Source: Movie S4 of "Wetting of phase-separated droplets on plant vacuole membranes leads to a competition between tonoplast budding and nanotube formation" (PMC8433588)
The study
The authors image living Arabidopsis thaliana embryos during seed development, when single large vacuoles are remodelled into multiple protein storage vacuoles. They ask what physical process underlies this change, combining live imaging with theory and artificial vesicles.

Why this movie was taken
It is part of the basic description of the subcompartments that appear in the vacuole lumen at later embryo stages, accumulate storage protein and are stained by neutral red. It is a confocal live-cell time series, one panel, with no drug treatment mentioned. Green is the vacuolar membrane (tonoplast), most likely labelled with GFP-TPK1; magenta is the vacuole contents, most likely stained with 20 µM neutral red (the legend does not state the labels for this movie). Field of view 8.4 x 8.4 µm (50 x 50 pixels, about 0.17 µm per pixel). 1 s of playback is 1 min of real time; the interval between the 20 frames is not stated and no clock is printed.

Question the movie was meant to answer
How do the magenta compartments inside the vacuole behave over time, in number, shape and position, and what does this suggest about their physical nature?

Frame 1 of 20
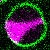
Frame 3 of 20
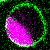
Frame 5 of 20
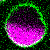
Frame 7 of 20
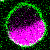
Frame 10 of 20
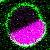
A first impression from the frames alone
The condensate leaves the arm's tonoplast site, then swings back and parks at about the same site: possibly slow coalescence finishing out of plane. Seen: the arm's upper edge touches one flank in frames 1-2. In frame 3 the protein-rich phase is a cap far from that site, and its contact line on the opposite flank has advanced by somewhat under 1 µm by eye. From frame 4 that contact line reverses and recedes. The leading edge climbs until, in frames 8-10, it stops close to where the arm had touched. The reversal and return to the same place are not explained by passive drift in one direction. Inference: the arm may not have fully retracted at frame 3. It, or a second droplet, may have stayed attached above or below the section, and the swing in frames 3-8 would then be the joined body slowly relaxing into one cap. That would also explain the temporary gain in section area and the blurred interface in frames 4-6. Pinning at a sticky membrane patch, or contents simply rotating back, could look alike.

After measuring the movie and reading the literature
Protein droplet swings back to its old edge
In one living plant-embryo vacuole, a protein-rich liquid lost its thin arm to the far wall, then its remaining cap swung about 70 degrees in roughly a minute and stopped with its edge where the arm had touched, a place where the vacuole outline was also slightly pinched.

This is one event in one vacuole seen in one plane; no z-stack exists to test what lay above or below.

The vacuole holds a protein-rich liquid, stained by neutral red, and a protein-poor one. In frames 1-2 the protein-rich liquid covers the left wall and sends an arm about 1 µm thick to the right wall, at 6-28°. One frame later, about 15 s by comparison with Fig. 1H, the arm has left the section and a cap faces lower left. The left contact line has advanced 13°; it then recedes 58° while the right one climbs from 296° to 24° and stays. The observation is confirmed. The membrane outline and its green pattern do not turn, so the contents moved within an almost fixed outline.

Is this coalescence finishing out of plane? Partly supported. The protein-rich section area rises 22% between frames 3 and 4, with almost no change of outline, and the interface is about twice as broad in frames 4-6 as after frame 8, as a tilted interface would look. But the gain mostly lasts rather than being temporary, motion blur is not fully excluded, and no haze remains at the arm's site in frame 3.

What fixes the parking place is open. From the outline of frames 3-5, the shortest interface cutting off the observed share has its axis at 295°; the cap stops at 295-297°. This favours a liquid resting at a waist. Several measurements weaken it. The minimum shifts to 300-310° for a smaller share. An independent sampling found a local minimum at 290°, but 14% of axes were shorter and the lowest value was on the opposite side. In other vacuoles, 2 of 4 caps that fitted the model lay at a local minimum and 2 missed by 25-30°; two further droplets did not fit the model. In-plane geometry also does not explain why the cap left its frame-3 position. Most important, the pinch may not predate the condensate: the arm was touching it in frame 1, and in Movie S5 a neck outlives the droplet that occupied it. Waist, lasting imprint of the arm, out-of-plane attachment and sticky patch stay entangled.

Fusions in Movies S3 and S7 settle without a swing, 0 of 2, though neither involves a bridge.

The paper reports 'repositioning' and displays the swing in Fig. 1H without frame 3 and without measurement; Fig. 2 and the supplement do not treat it. Geometry-driven droplet migration is known in theory. What remains new is the measured reversal and return, in one vacuole.

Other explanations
1) Contact history (the first reader's version), about 40% as cause of the location: arm or second body still attached out of plane, or a dent left by the arm. For: area step, broad interface, dent at 24-33° present in frames 1-2 and persisting in frames 3-4 without in-plane β, lasting neck in S5. Against: no haze at the site in frame 3, so any attachment must be outside the optical section, depth unknown. A variant: the 'arm' was a sheet around a 7.9 µm² protein-poor region that opened into the upper lumen. 2) Sticky membrane patch, about 15%: contact line fixed at 22-26° for 13 frames; not separable from a dent. 3) Whole vacuole rotating, under 5%: outline and rim pattern do not turn; tangential membrane flow or stirring of the contents is untested. 4) Focus shift, about 5%: outline area changes about 3%, an insensitive test near the equator. 5) Motion blur as source of the broad interface: blur is not smaller mid-chord, which rejects only turning about the centre; otherwise open.

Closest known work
Nearest: PMC8433588 (opened, source): same event, called coalescence and repositioning; what is left as new is the measured reversal (13° advance, then 58° recession) and the return to the arm's site in one vacuole. PMC13256346 (opened, keyword passages): theory of condensates migrating along tapering membrane tubules to a minimum-energy position, and pinning by slow tethers; same principle, but outside a tubule. PMC6465328 and PMC9965763 (opened, keyword passages): wetting caps and contact-line forces in two-phase vesicles; no swing after fusion in the passages read. PMC8683412 (abstract only): confined drops move to minimum-energy regions in wedges.

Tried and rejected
Rejected: rigid turning of the vacuole; large drift; threshold artefact for the area step; blur from turning about the centre. Not found: residual haze at the arm site in frame 3; a swing after fusions in S3 and S7. Discarded as invalid: a first chord test on other movies, whose minima fell at multiples of 45° from pixel-grid aliasing and whose masks merged neighbours; repeated with random sampling and corrected masks. In a check two S7 droplets fitted the straight-chord model badly (overlap 0.25 and 0.37) and were not counted; their axes were 45-50° from any minimum. Dropped from my first version: the claim that the waist is a simpler explanation than contact history, and its 60% likelihood.

